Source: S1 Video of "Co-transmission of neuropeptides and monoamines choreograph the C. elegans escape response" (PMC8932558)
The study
The authors use the nematode Caenorhabditis elegans to ask what the neuropeptide gene flp-18 does in locomotion and in the escape response to touch or plate tap. flp-18 is active in several neurons, including RIM (which also makes tyramine) and AVA. They compare wild type, flp-18 mutants and worms overexpressing flp-18.

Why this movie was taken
It shows the locomotion of overexpressing worms, called FLP-18(+++), which carry a high-copy flp-18 transgene driven by the gene's own promoter. The paper's behavioural work used young adults on agar plates with a thin bacterial lawn. Single greyscale panel with several worms in view; no fluorescent marker is displayed, and worms appear dark on a pale background. No labels, clock or scale bar are visible in the first and last frames; the frame interval and scale are not stated. The caption mentions no touch or tap. There is no wild-type worm alongside for comparison.

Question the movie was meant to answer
How do worms with extra flp-18 move across the plate, in body posture, coordination and direction of travel?

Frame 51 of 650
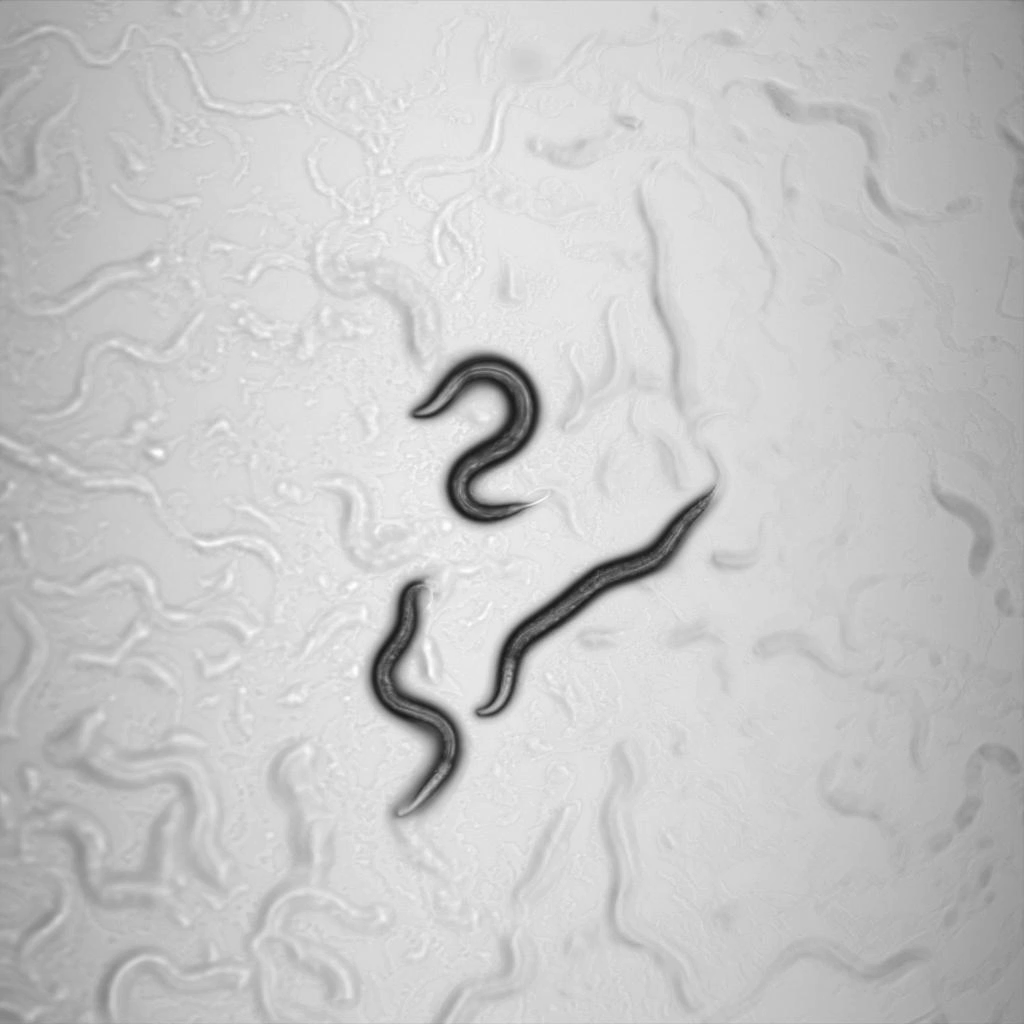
Three *C. elegans* are crawling or resting on agar, each a muscular tube under internal pressure. Four strips of body-wall muscle run along the body, two dorsal and two ventral. Cholinergic motor neurons contract one side while GABAergic neurons relax the opposite side, and the bends travel along the body, pushing against the agar. Tailward waves drive forward crawling through B-type motor neurons, and headward waves drive backing through A-type neurons commanded largely by AVA. RIM, linked to AVA, releases tyramine, which helps coordinate reversals. FLP-18 peptides from AVA, RIM and other neurons act on slower G-protein-coupled receptors, and other work suggests they tune circuit and muscle excitability. Here the extra gene copies probably raise peptide release from the native sources, testing whether excess changes bend depth, wave coordination or the choice of direction.

The worms are in quite different postures. One, its head marked by the blunter end opposite a whip-like tail, is folded into two deep bends; its neighbour is nearly straight through the midbody with a sharply flexed head; the third holds a moderate S. Deep bending could reflect strong muscle drive, but also an ordinary turn. One frame cannot give direction or wave travel, and there is no wild type for comparison.

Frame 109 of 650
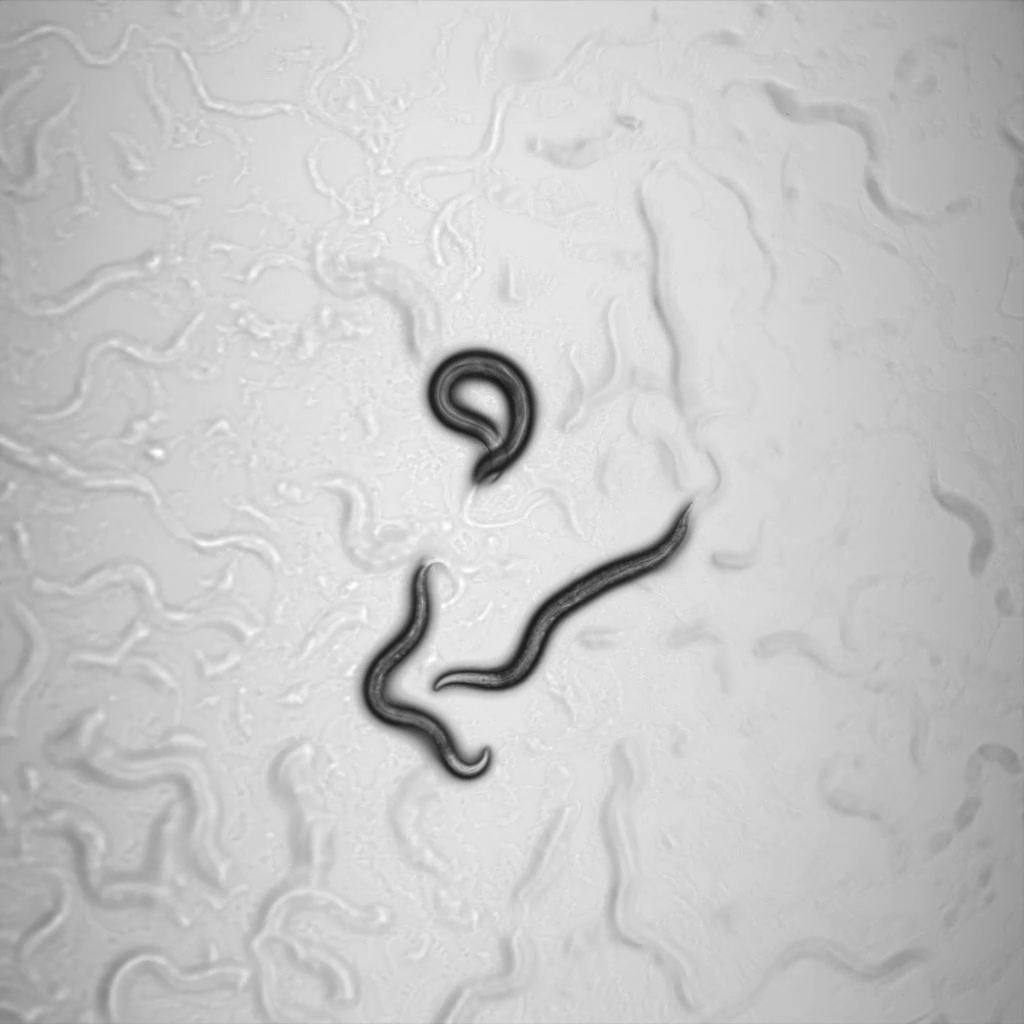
The worms already run different motor programs: one drives itself into a closed coil while crawling forward, its neighbour creeps forward, and the third backs briefly before inching forward. In the coiling worm, the head keeps bending to the same side, probably by prolonged contraction of one side's muscle with the opposing side relaxed. The head curls inward, reaches the midbody and then slides along it to the rear, while the tail draws forward out of its groove. Head leading and tail following mean this deep turn is made during forward movement. Omega turns typically follow reversals, but no reversal precedes this one within the interval.

The straighter worm gains less than a tenth of a body length: its tail leaves its groove as its head sweeps and a new bend deepens behind it. The third worm begins with a short reversal of about 15% of its length. Its tail presses a new hooked groove into the agar while the opposite, paler end, its head, is drawn back and the neck bend ends nearer the nose, a headward wave consistent with A-type drive. No worm touches it. From about frame 85 the tail slips out of that hook as the head swings to the other side, so forward drive has slowly resumed.

Excess FLP-18 could be biasing bend depth or muscle excitability, but not all worms coil, and spontaneous turning would look similar.

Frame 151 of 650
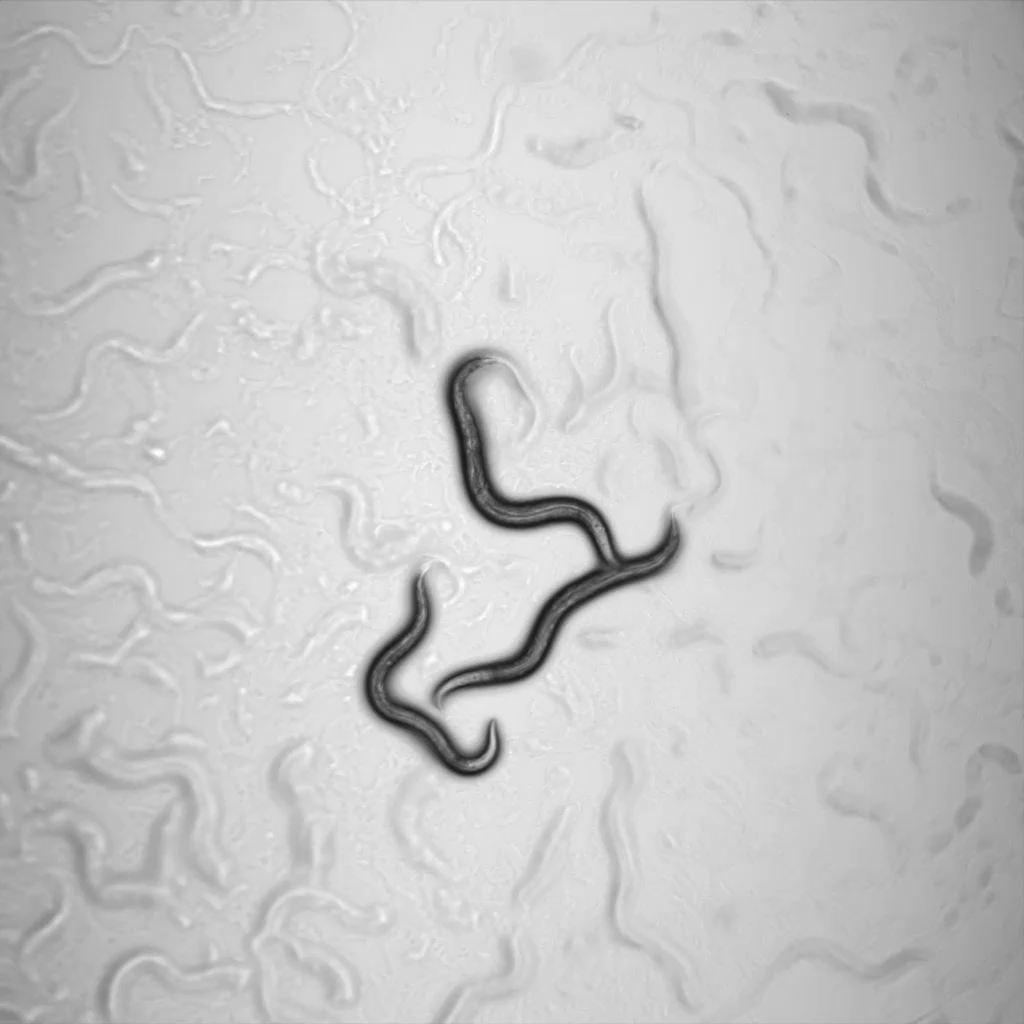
The coiled worm opens its coil by crawling forward rather than backing out. Its head passes the rear of its own body, then swings to one side, curls, extends and bends to the other side, while its tail draws along the curved groove the body has just made. The deep bends stay nearly fixed on the agar as the body slides through them, so the wave travels tailward along the body, as B-type motor neurons would drive it. Bending is exaggerated, yet head-to-tail coordination survives. This favours a change in bend depth over loss of the rhythm, though a spontaneous steep turn could look the same.

By the end its head meets the neighbour's rear body. No reversal by either worm is visible yet.

The other two keep sweeping their heads but barely advance. The third worm's upper end has slipped slightly out of its groove, supporting the lower end as the head and slow forward movement. Progress thus differs greatly among worms, whether through transgene variation or behavioural state.

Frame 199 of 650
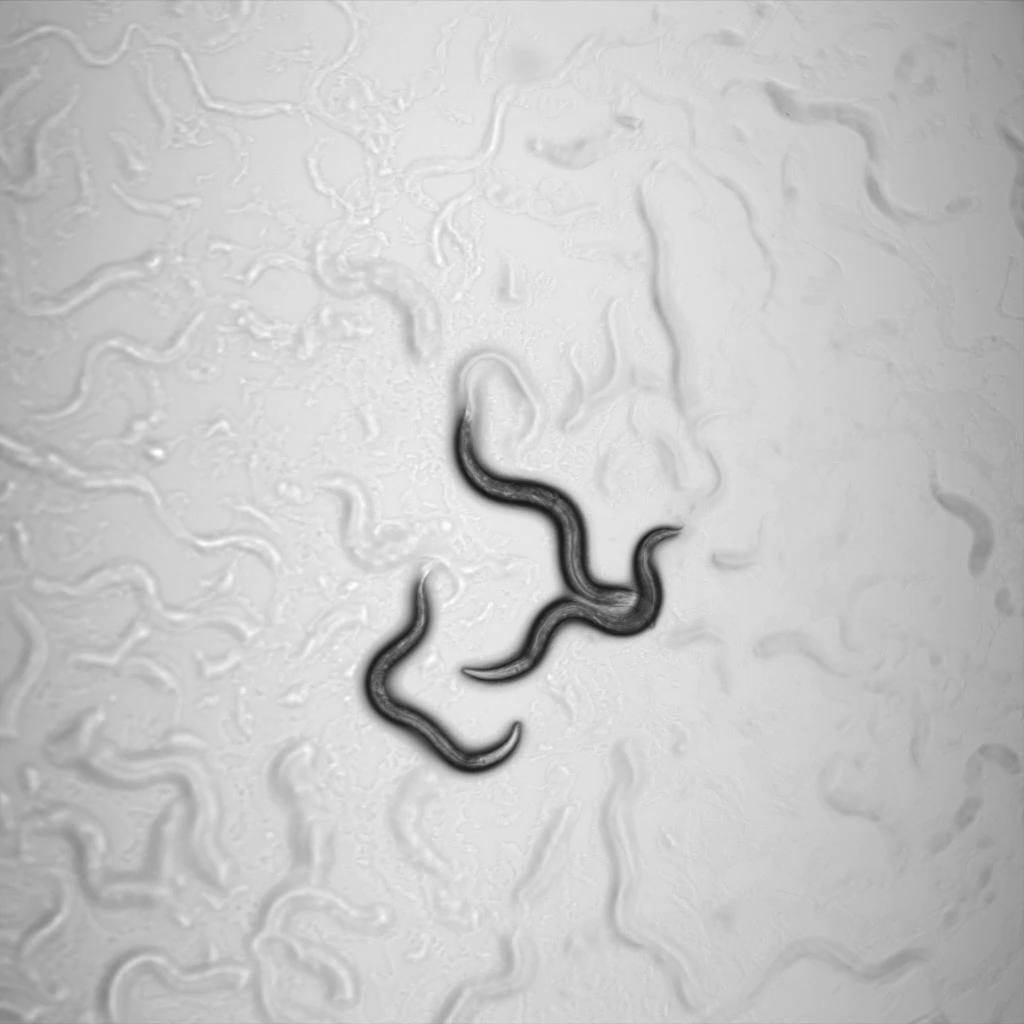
The neighbour now appears to switch from forward crawling to a short backward movement. It first advances until its head touches the third worm's flank, then withdraws its head while its rear bends deepen and its tail tip pushes outward again. AVA and A-type motor neurons would drive such backing, with RIM tyramine probably supporting it. Nose contact is a plausible trigger, since in other work head touch evokes reversal. However, the first worm's head is pressing on its rear, so part of that bend could be passive, and a spontaneous reversal is also possible.

The first worm keeps crawling forward: its tail follows the old groove out of the loop while its head probes, curls, then lies along the neighbour's body. Its deep bends still pass tailward in order.

The third worm sweeps its head while its tail hardly moves, so head bending continues without a wave strong enough to propel the body. Direction control thus remains available in at least one FLP-18(+++) worm.

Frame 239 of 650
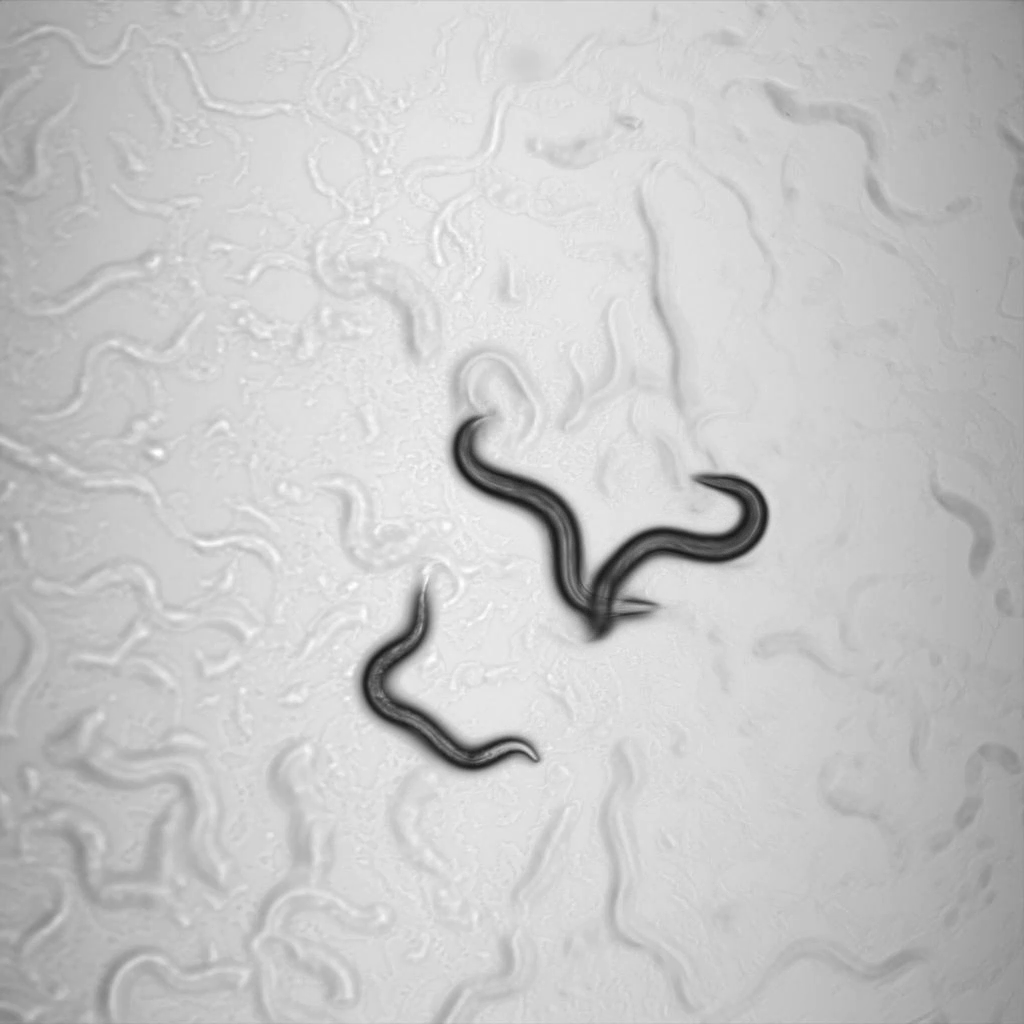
The neighbour now commits to a sustained reversal, which makes active backing more likely than the passive push I considered earlier. Its tail leads outward and hooks into a deep new bend while its head draws back along the body's path, ending where the two worms cross. Bends starting at the tail and travelling headward fit A-type motor drive under AVA. Backing quickens late in the interval, perhaps as the body pulls free of the other worm.

The first worm at first still creeps forward, its head emerging beyond the neighbour's body and sweeping. It then seems to switch too: its head withdraws slightly while its tail pushes back and hooks into the old groove. Contact or drag from the moving neighbour could be the trigger, but a spontaneous switch would look the same.

The third worm sweeps its head across to the opposite side with its tail anchored. Excess FLP-18 therefore leaves forward-to-backward switching possible, with deep bending in both directions.

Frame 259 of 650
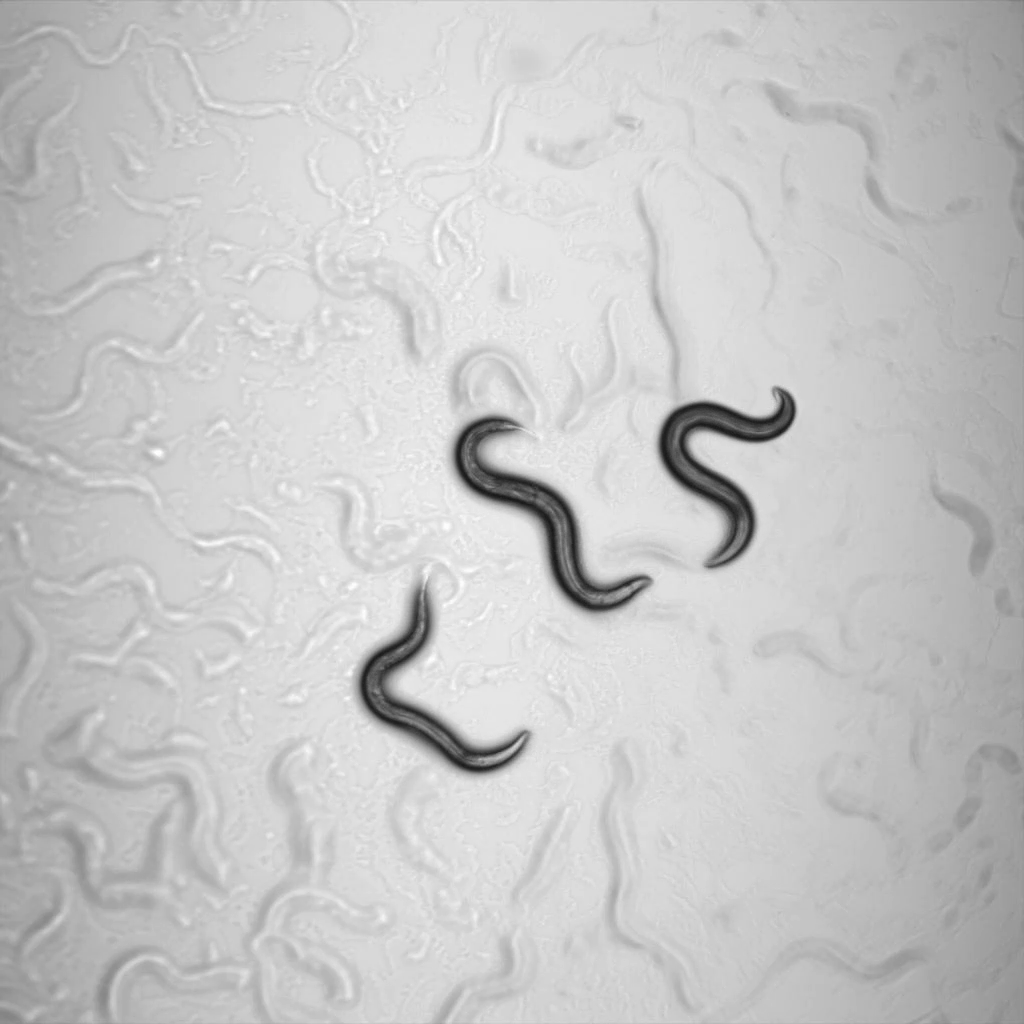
The neighbour sustains its reversal for more than half a body length, freeing itself from the first worm. Its tail leads, hooking first to one side and then to the other, while its head slides out along the path its body made. The deep bend that began near the tail stays almost fixed on the agar and ends near the head as the body backs through it. That is a headward wave, as expected from A-type motor neurons under AVA command. Bends are deep but ordered, so strong curvature does not prevent coordinated backing.

The first worm backs only briefly, its tail sliding further into the old groove slightly beyond the moment of separation, so drag cannot explain all of it. Backing ends by about frame 251. The tail then slides back out of the groove while the head straightens, curls to the opposite side and edges outward, so B-type forward drive has already returned.

The third worm still sweeps its head with its tail anchored. The neighbour's long reversal and the first worm's short one could reflect circuit bias from FLP-18, or ordinary variation.

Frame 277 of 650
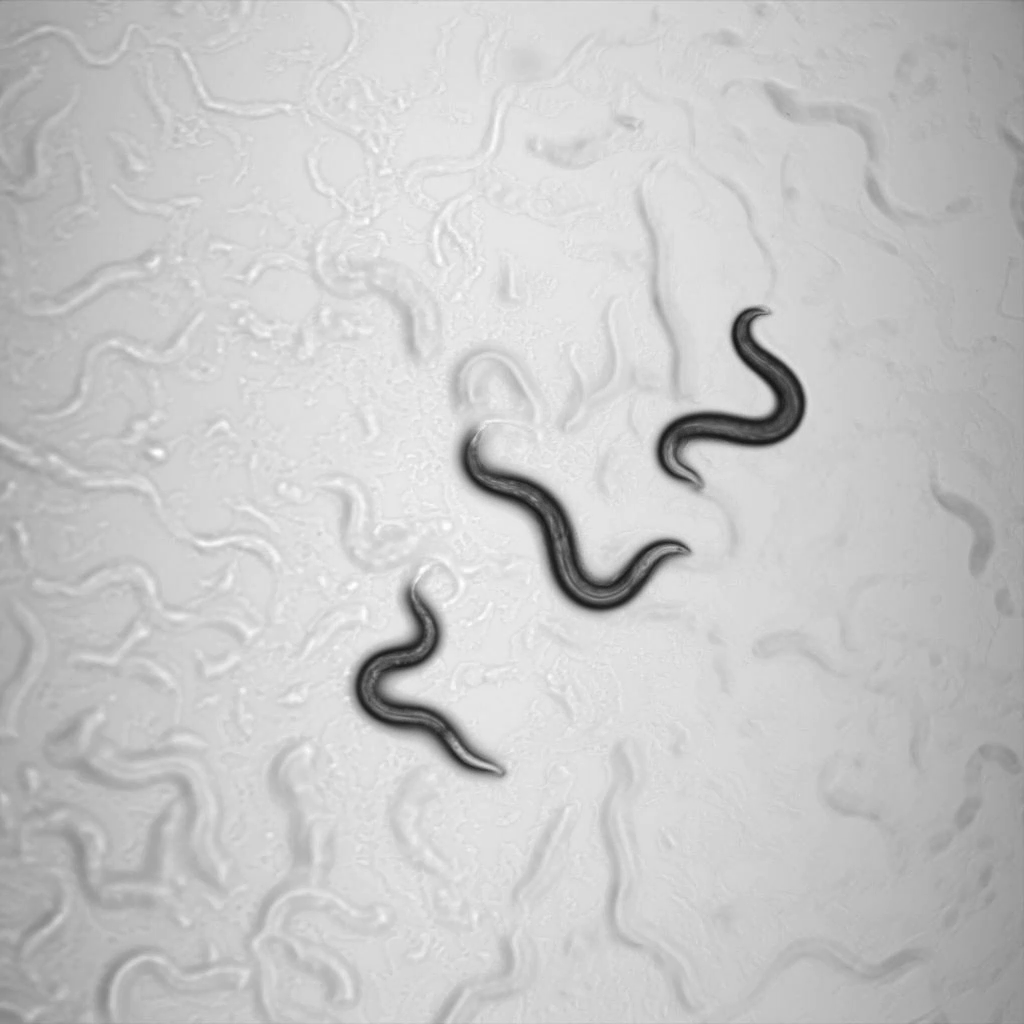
The neighbour and the first worm now run opposite motor programs at the same time, so excess FLP-18 does not lock these animals into one direction. The neighbour backs by a further 40% of its length: its tail curves ahead while its head slides back along its old groove, and the bend that began as the tail hook now lies near midbody, nearly fixed on the agar. Progress slows late in the interval, perhaps because A-type drive under AVA is waning, although no forward switch has occurred.

The first worm keeps crawling forward. Its head curls, extends and bends the opposite way while its tail draws out of its groove, consistent with sustained B-type drive.

The third worm ends its long standstill by starting to back. The bend just ahead of its tail deepens, its rear bends shift headward and its head is drawn in by nearly a tenth of a body length, a weak headward wave consistent with A-type drive. Its head sweeps from side to side as it backs. In wild-type escape, RIM tyramine suppresses head movements during backing, with LGC-55 relaxing the neck muscle (PMC3614513), so that suppression may be weak here, although this reversal is slow and spontaneous.

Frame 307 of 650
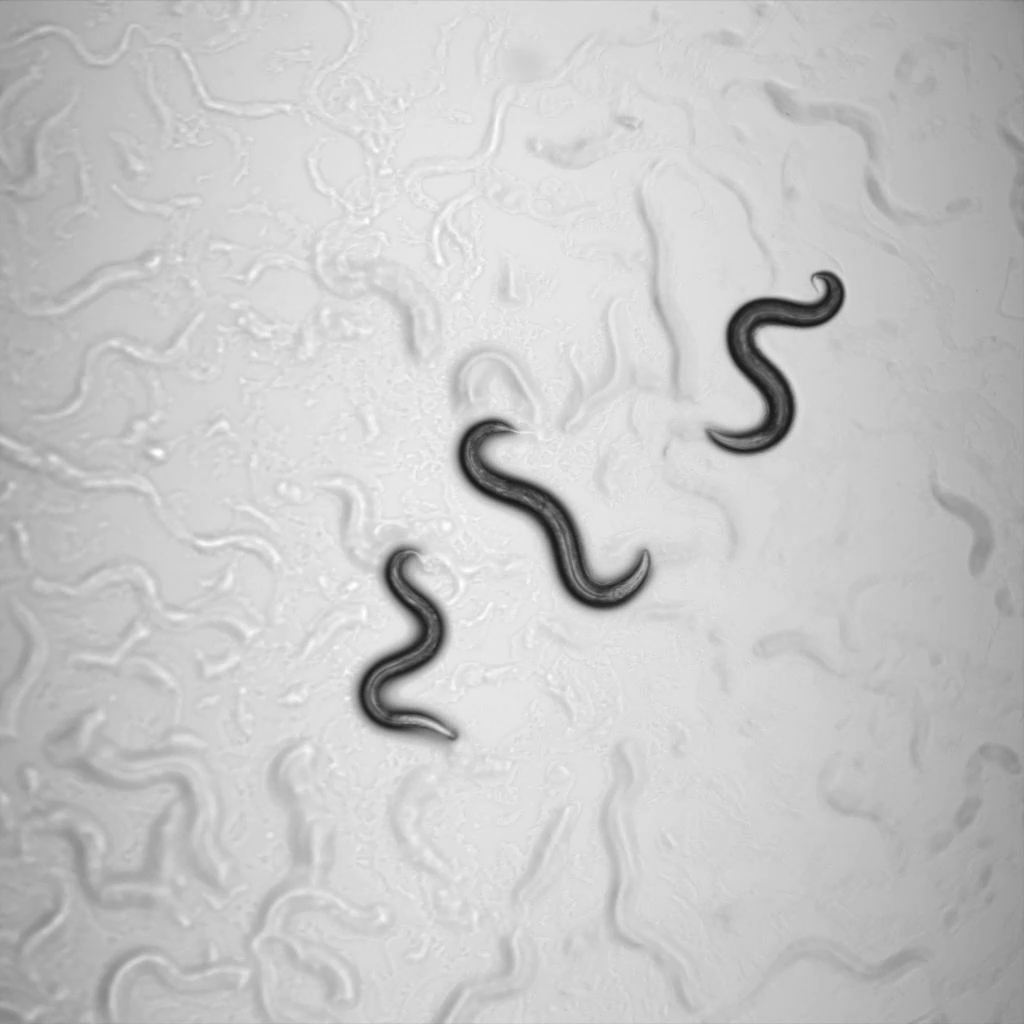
All three worms are now backing, having entered reversal at different times, so in each the motor circuit has shifted from B-type toward A-type drive, presumably through AVA. The neighbour's reversal nearly stalls around frame 299 and then picks up again. Its tail hooks to one side and then the other while its head straightens and is drawn in, and the former midbody bend stays nearly fixed on the agar, ending closer to the head.

The first worm sweeps its head and creeps forward until about frame 289, then reverses by about 14% of its length: its head withdraws and hooks while its tail pushes back into the old groove. The third worm, already backing before this, speeds up. Its tail pushes out beside its looped groove rather than into it, and its posterior bends travel headward while its head keeps bending from side to side.

No worm touches another here, and the staggered onsets argue against one shared disturbance. Excess FLP-18 could favour starting reversals; in other work flp-18 mutants reverse less often than wild type (PMC5965667). Without a wild-type worm alongside, ordinary variation remains possible. Posterior bends remain deep and ordered.

